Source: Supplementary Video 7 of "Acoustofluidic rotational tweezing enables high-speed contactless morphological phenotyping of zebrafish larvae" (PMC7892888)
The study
The authors build a chip in which an electrode transducer on a piezoelectric substrate sends surface acoustic waves into a liquid-filled channel, setting the fluid in motion. It is meant for handling zebrafish without contact under an ordinary microscope, mostly larvae at 5 days post fertilization.

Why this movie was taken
To try the device on a much earlier stage. It shows one zebrafish embryo (0 days post fertilization, before tail extension) inside its intact chorion, the outer membrane. Perivitelline fluid lies between the chorion and the body inside, which the paper calls the yolk. Single panel, greyscale transmitted-light appearance; no fluorescent marker is shown. Printed labels read "Acoustics off" or "Acoustics on". Scale bar 200 µm. Genotype, drive voltage, frame interval and playback speed are not stated for this movie, and no clock is printed.

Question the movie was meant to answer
What, if anything, changes in the chorion and in what it encloses when the acoustics are switched on, compared with off?

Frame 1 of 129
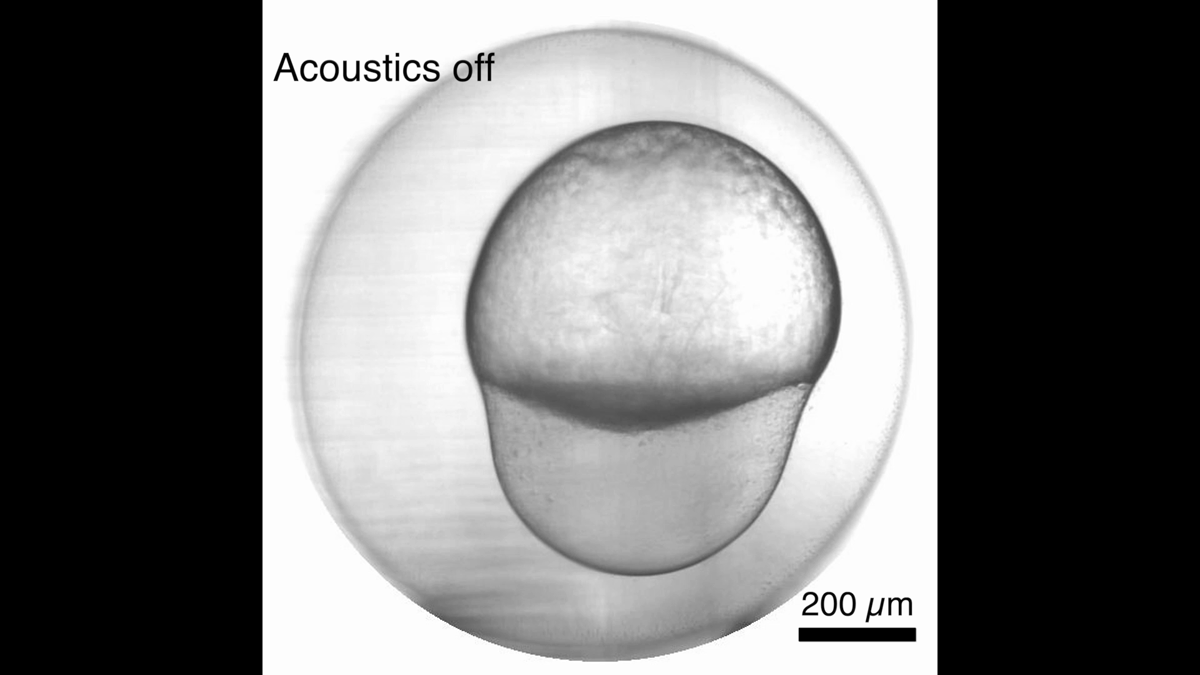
The system is a very early zebrafish embryo lying free inside its chorion, a protein shell about 1 mm across. In zebrafish, egg activation triggers cortical granule release, and the water drawn in afterwards lifts the chorion away to form the perivitelline space. Here that space is wide and the body sits off-centre, with no visible attachment to the shell. The large, granular, strongly refracting sphere is the yolk, roughly 630 µm wide; the smooth, clear cap on it is the blastodisc, marking the animal pole. Cytoplasm streams out of the yolk to build this cap, which later divides while the yolk stays uncleaved. No furrow or cell outline shows in the cap, so this is probably the one-cell stage, although a furrow could be hidden in this view. The body that the paper calls "the yolk" therefore includes the cytoplasm too.

With no muscle or tail, the embryo cannot swim or twitch. The experiment asks whether streaming in the channel moves the chorion, and whether that motion passes through the perivitelline fluid to the body. The shell could turn alone, drag the body with it, or leave it lagging. With acoustics off, the chorion is round, and the yolk and cap are smoothly outlined and intact; this single frame gives the starting orientation but cannot show whether anything is moving.

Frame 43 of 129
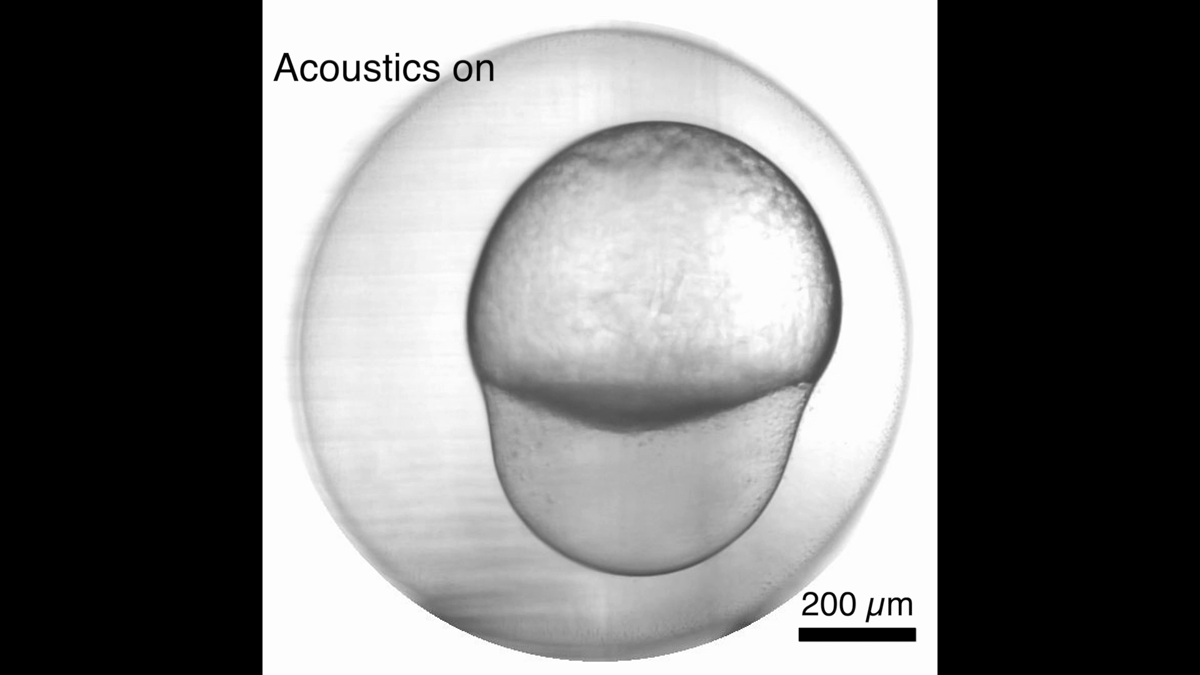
As the label changes to acoustics on, the contents of the body begin to move while the chorion does not. The acoustics-off stretch is one held picture rather than a live recording, so it gives the starting orientation but cannot show that the body was at rest before switch-on. The first moving frame differs from it by only one ordinary step: the fine upright creases over the yolk lean about 10° further, the fainter marks beside them rearrange, and the yolk margin, blastodisc and animal–vegetal axis barely shift. The chorion's rim texture stays where it was.

Creases that change while the rim is fixed most likely belong to the body, seen through the translucent yolk. A small roll of the body would do this; so would movement of cytoplasm within the yolk, and one step cannot separate them. Turning of the shell alone is less likely, because it should carry the rim texture along.

With no muscle, the body can be turned only by its surroundings or by its own cytoplasm. The yolk and cap keep their shape, with no rupture and no furrow visible.

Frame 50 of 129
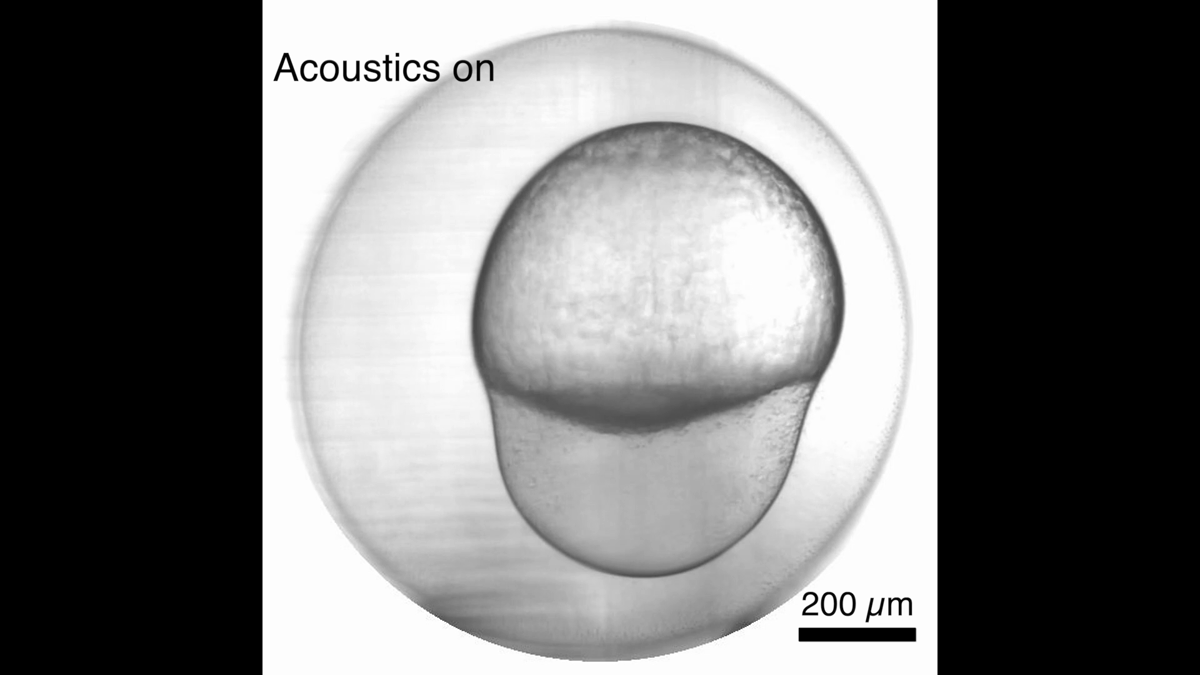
The body is rolling inside a stationary chorion, mainly about its animal–vegetal axis. Two creases over the yolk show it best: the upright one shifts about 15 µm one way while its tilted neighbour moves the other way and fades. Opposite motions at the same moment are what marks on the near and far sides of a turning axis would make, and no sliding shell would produce them. Fine texture near the vegetal pole travels with the upright crease; if it lies on the near surface, the body has turned roughly 15° in these seven frames.

Because the body is almost axisymmetric, its outline hardly reports this turn. The cap's tip nevertheless drifts about 10 µm opposite to the upright crease, as a slightly lopsided body would when rolled, or as a small in-plane tilt would produce. The chorion's rim texture does not move, so the perivitelline fluid lets the unattached body turn alone. Acoustically driven motion of that fluid is the likely source of torque, but no flow is visible. The cap remains smooth and uncleaved in this view.

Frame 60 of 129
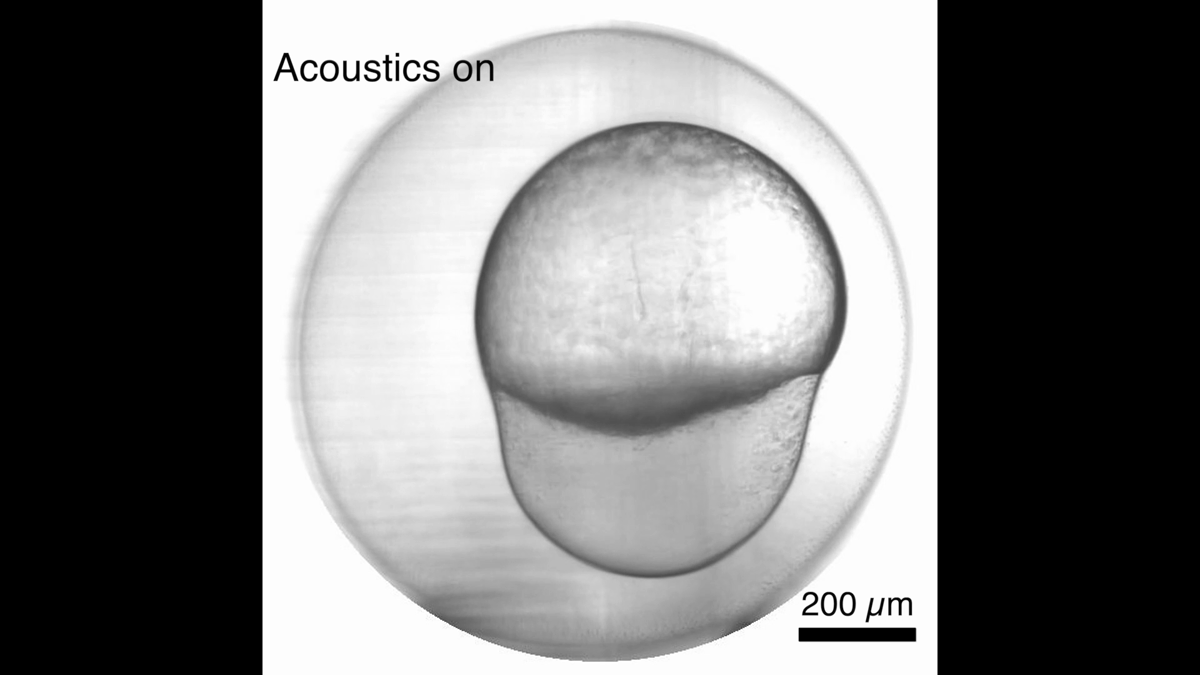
The embryo's body keeps rolling inside a chorion that shows no turning. The upright crease over the yolk sharpens and moves about 30 µm sideways, while the yolk margin drifts only about 5 µm the opposite way. Structures that clearly belong to the body change too: the granular patch on one flank of the blastodisc becomes coarser and broader, the cap's tip swings about 15 µm, and its boundary with the yolk becomes more tilted. The chorion's rim and the speckles near it stay in place.

A roll mainly about the animal–vegetal axis would carry surface features sideways yet leave a nearly axisymmetric outline almost unchanged. Texture near the vegetal pole moves as if the body turned a further 20° or so. Sound can probably pass the thin chorion and stir the perivitelline fluid, putting torque on the unattached body, though no flow is visible. The cap stays smooth, with no furrow, so cleavage does not explain the change.

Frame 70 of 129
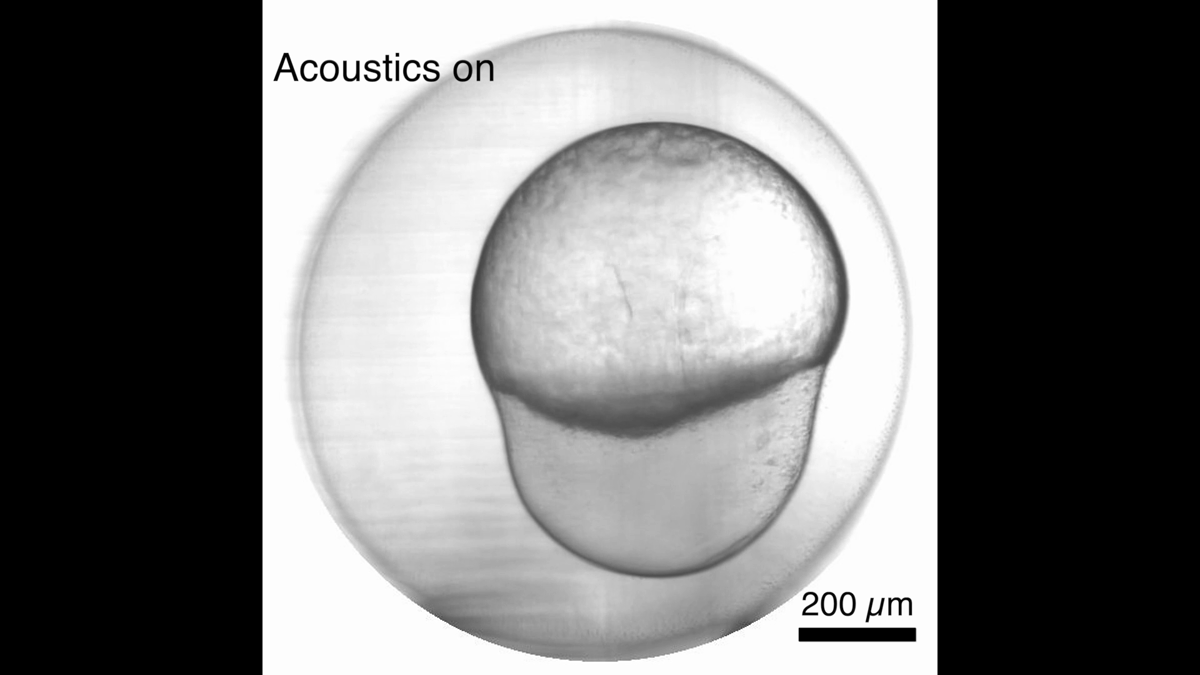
The body continues its slow roll inside the chorion, and its animal–vegetal axis now tips slightly as well. The main crease over the yolk moves another 20–30 µm in the same direction and leans roughly 10° further. Granules in the blastodisc's flank spread inward the same way, which strengthens the view that the crease belongs to the body rather than the shell. The yolk–cap boundary tilts only about 2° more, so most of the motion is rotation out of the image plane. The chorion rim and nearby speckles stay put.

Torque on the unattached body probably comes from acoustically driven perivitelline flow, which remains unseen; gravity righting the body could also contribute. The yolk outline broadens by about 10 µm, probably because a slightly irregular body presents a new profile, although mild deformation is possible. Ooplasmic streaming could rearrange granules, but would not readily explain this coordinated turn. The cap remains smooth, with no furrow.

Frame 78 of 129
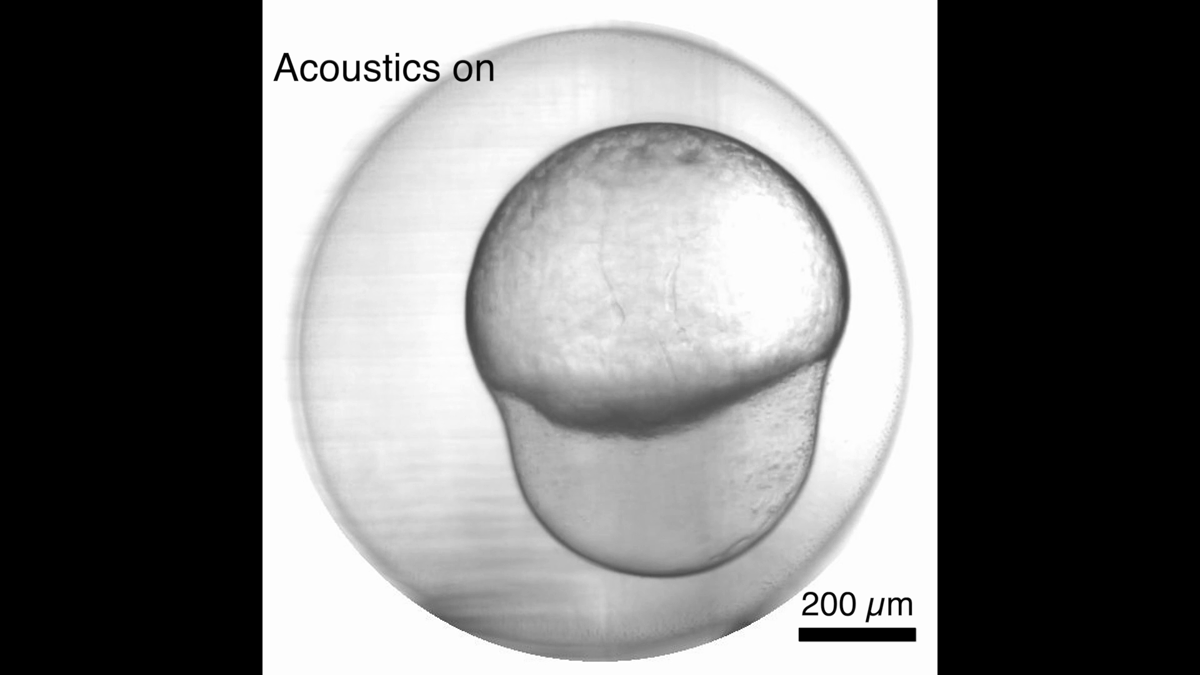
The body keeps rolling, mainly about its animal–vegetal axis, while the chorion stays in place, so the perivitelline fluid still lets the two move independently. The main crease over the yolk drifts about 20 µm further the same way and lengthens toward the vegetal pole. A second crease, nearly still until now, sharpens beside it and begins moving the same way, as the granular patch extends further inward over the blastodisc. Granules on the near surface of the cap travel much further than the creases, at a pace equivalent to about 20° of turn. Yolk and cytoplasm therefore probably turn as one body, with the creases nearer its axis. The yolk broadens by about 10 µm and the cap's tip shifts by a similar amount in the opposite direction to the creases, as a slight in-plane tilt or a lopsided body would produce.

The creases run roughly along the animal–vegetal axis, so they may be cytoplasmic channels between yolk globules. A double contour appears along one flank of the cap near the animal pole. Rotation may bring a surface bump into profile, though a new fold or an early furrow seen obliquely cannot be excluded. Nothing has ruptured.

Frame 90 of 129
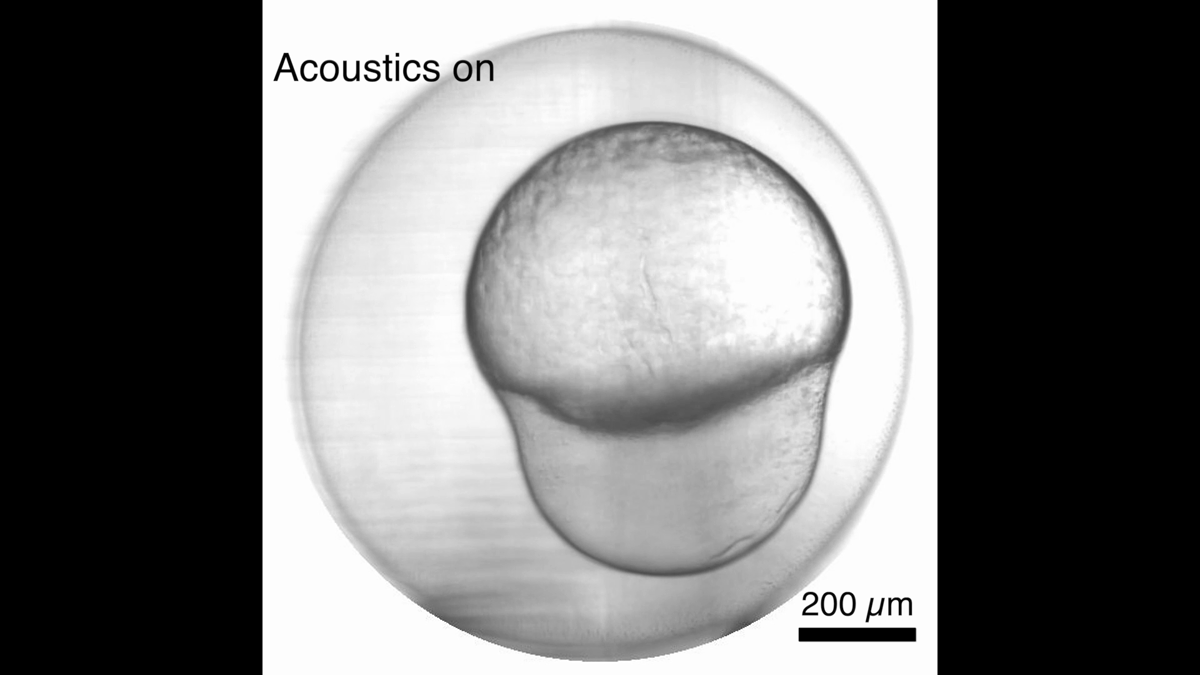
The body keeps rolling inside the stationary chorion with no visible slowing, which suggests a sustained drive rather than one initial push. Granules on the near surface of the cap sweep steadily across it, at about 2.5° per frame, so the body turns roughly 30° over this interval. The second crease takes over as the clearest mark over the yolk, travelling about 30 µm in the same direction and leaning further, while the earlier main crease barely moves and fades. Both move far less than surface granules, so they probably lie near the rotation axis and should not be read as a measure of the turn.

The cap swings about 10 µm opposite to the creases, from a small in-plane tilt or a lopsided body turning. The double contour near the animal pole lengthens, yet it holds its place to within a few micrometres while granules move past beside it. A bump or furrow carried by the roll should have moved along too. It is therefore more likely a fold kept in one place by local stress, although the very pole may turn less visibly than the flank. The yolk and cap outlines stay intact.

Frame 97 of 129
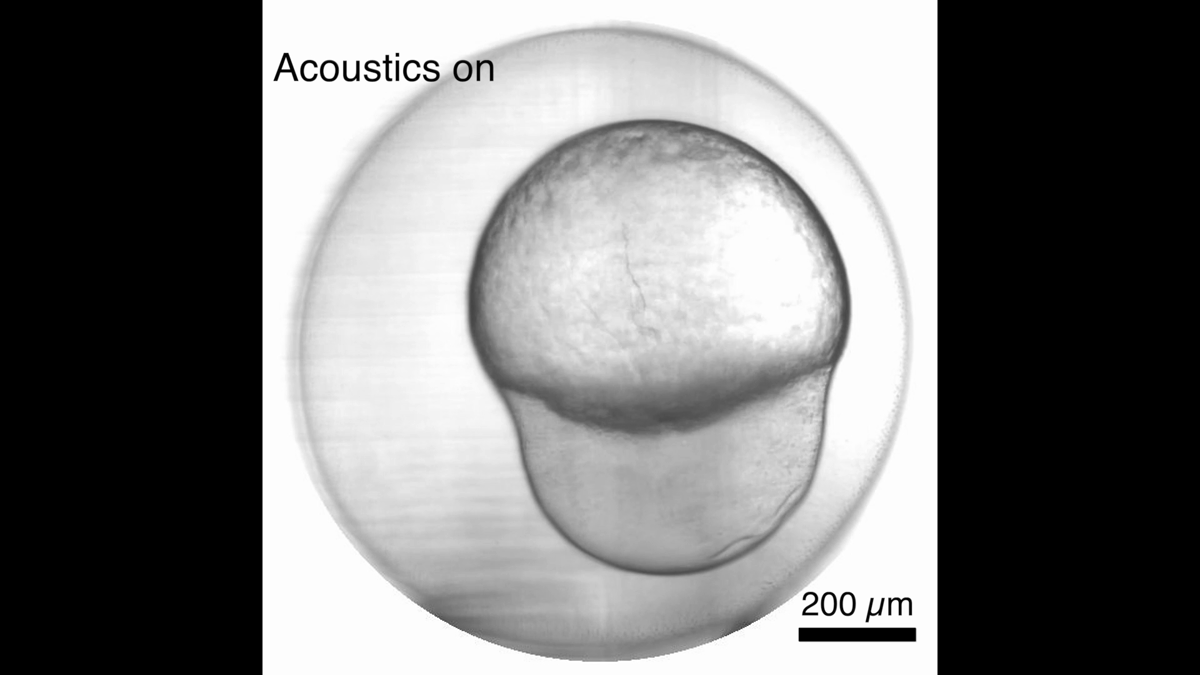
The body continues its roll inside the chorion at the earlier pace, so the drive still looks sustained while the acoustics stay on. Cap granules keep crossing the near surface at about 2.5–3° per frame, a further turn of about 20°. The second crease, now the clearest mark near the middle of the yolk, moves only about 25 µm the same way, and its end lengthens toward the vegetal pole; so small a shift for so large a turn fits a mark close to the axis. A fainter oblique crease beside it moves further, and also toward the vegetal pole, so the body may be tipping slightly in depth as well, or the yolk shifting locally.

Fine granules reappear along the cap's flank and extend inward, which fits their turning toward the viewer. The yolk narrows by only 5–10 µm along one side, as a slightly irregular body would when turned. The double contour near the animal pole grows more distinct without becoming a deep cleft, and it still does not travel with the granules. A fold held in place is likelier than one carried round, and a furrow is not excluded. The chorion rim stays fixed, and the embryo remains intact.

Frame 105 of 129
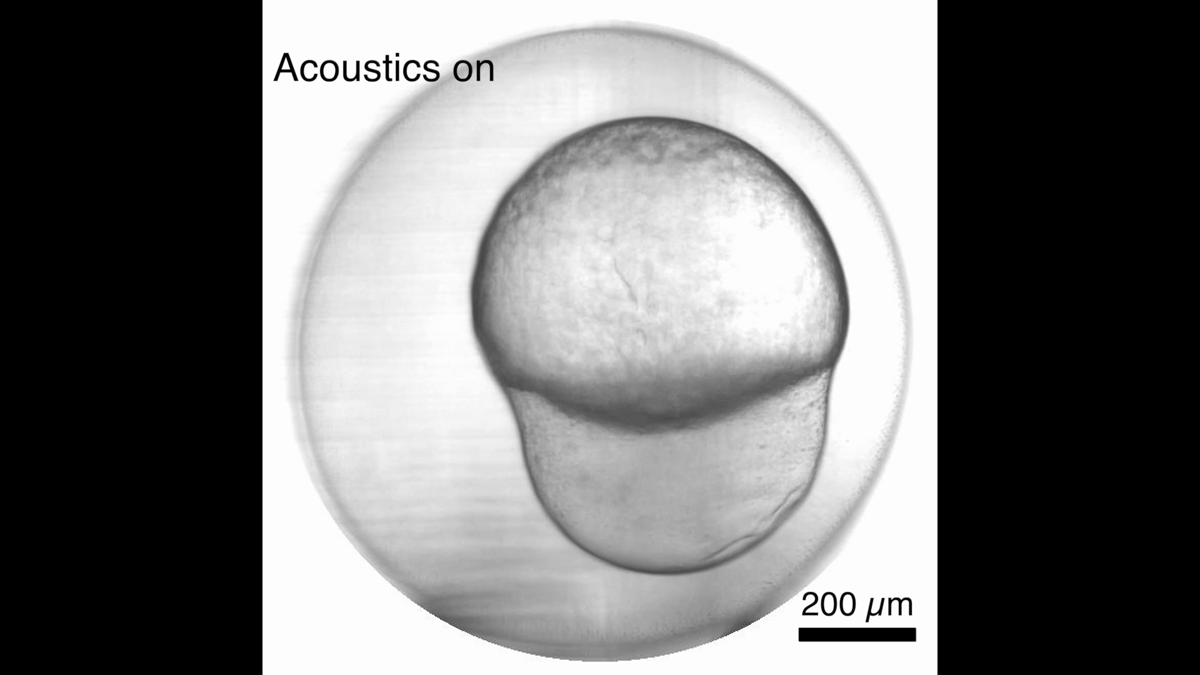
The body is still rolling inside the fixed chorion while the acoustics stay on, so torque probably still reaches it through the perivitelline fluid. Cap granules move on by roughly 15–20°, and their pace begins to ease toward the end of the interval. The main crease over the yolk agrees, moving only about 15–20 µm the same way, somewhat less than before. The fainter oblique crease disappears early, probably as it turns out of focus, though cytoplasm shifting between yolk globules could also erase it.

Coarser texture becomes clearer near the vegetal pole, and granules spread further inward from one flank of the blastodisc. Both fit new surface turning into view, possibly with a slight tip in depth. The yolk narrows slightly, and the flank that near-surface features travel toward becomes faintly uneven. The cap's tip has stopped swinging, so the animal–vegetal axis holds its direction. The double contour near the animal pole lengthens slightly while staying in place as granules pass it, which again fits a locally held fold better than a carried one; cleavage remains unproven. Nothing has ruptured.

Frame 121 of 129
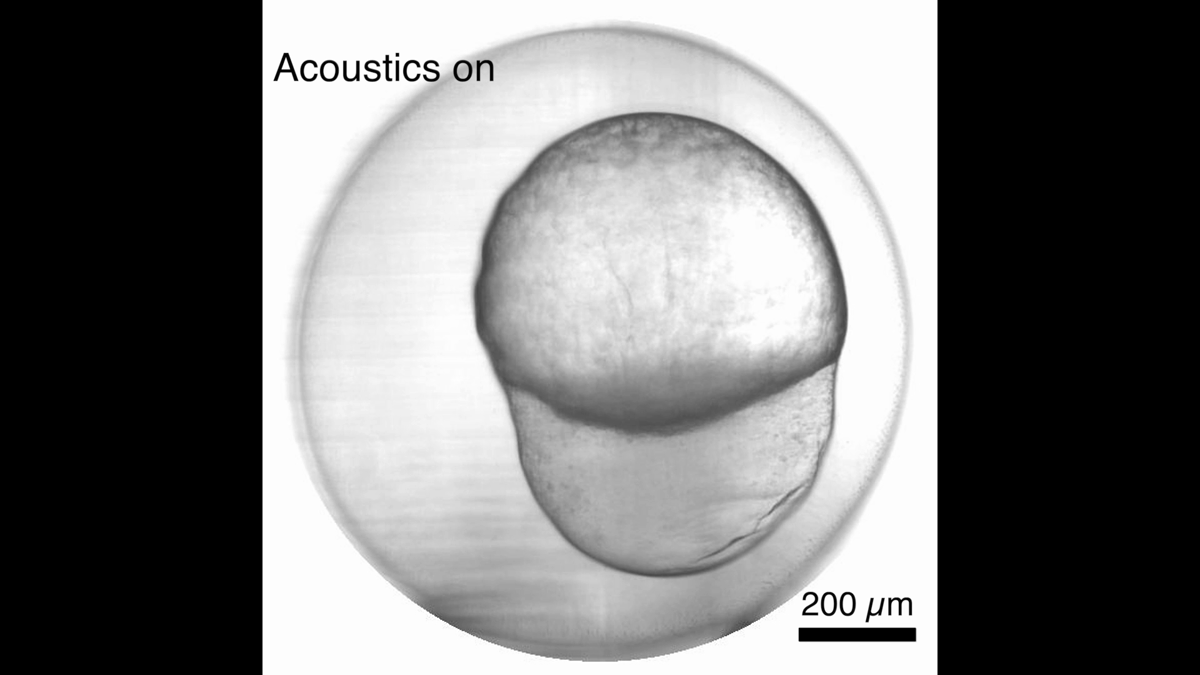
The roll slows markedly within the fixed chorion while the acoustics remain labelled on. Granules on the blastodisc's near flank still extend inward, but their pace falls from over 2° to about 0.5° per frame, so the body turns only some 20° in all. The yolk creases slow with them. The main crease creeps less than 10 µm further the same way, while a second upright crease emerges beside it and moves about 30 µm the opposite way before settling. Opposite motions fit marks on opposite sides of a deep rotation axis. A weaker drive or resistance from the body's new shape or position could slow the turn; so could a change in frame interval, which is not stated.

The yolk flank toward which near-surface features travel becomes clearly lobed, while the opposite flank stays smooth. That surface was probably near the opposite flank about half a turn earlier, when no lobes showed there, so deformation of the yolk is likelier than old bumps reaching the profile. The body also lengthens by about 10 µm along its animal–vegetal axis.

The double contour near the animal pole darkens into a jagged line without leaving its place, and the cap's flank beside it develops a slight kink. A fold growing in place fits better than one turning edge-on; a cleavage furrow remains unproven, and neither yolk nor cytoplasm is leaking.

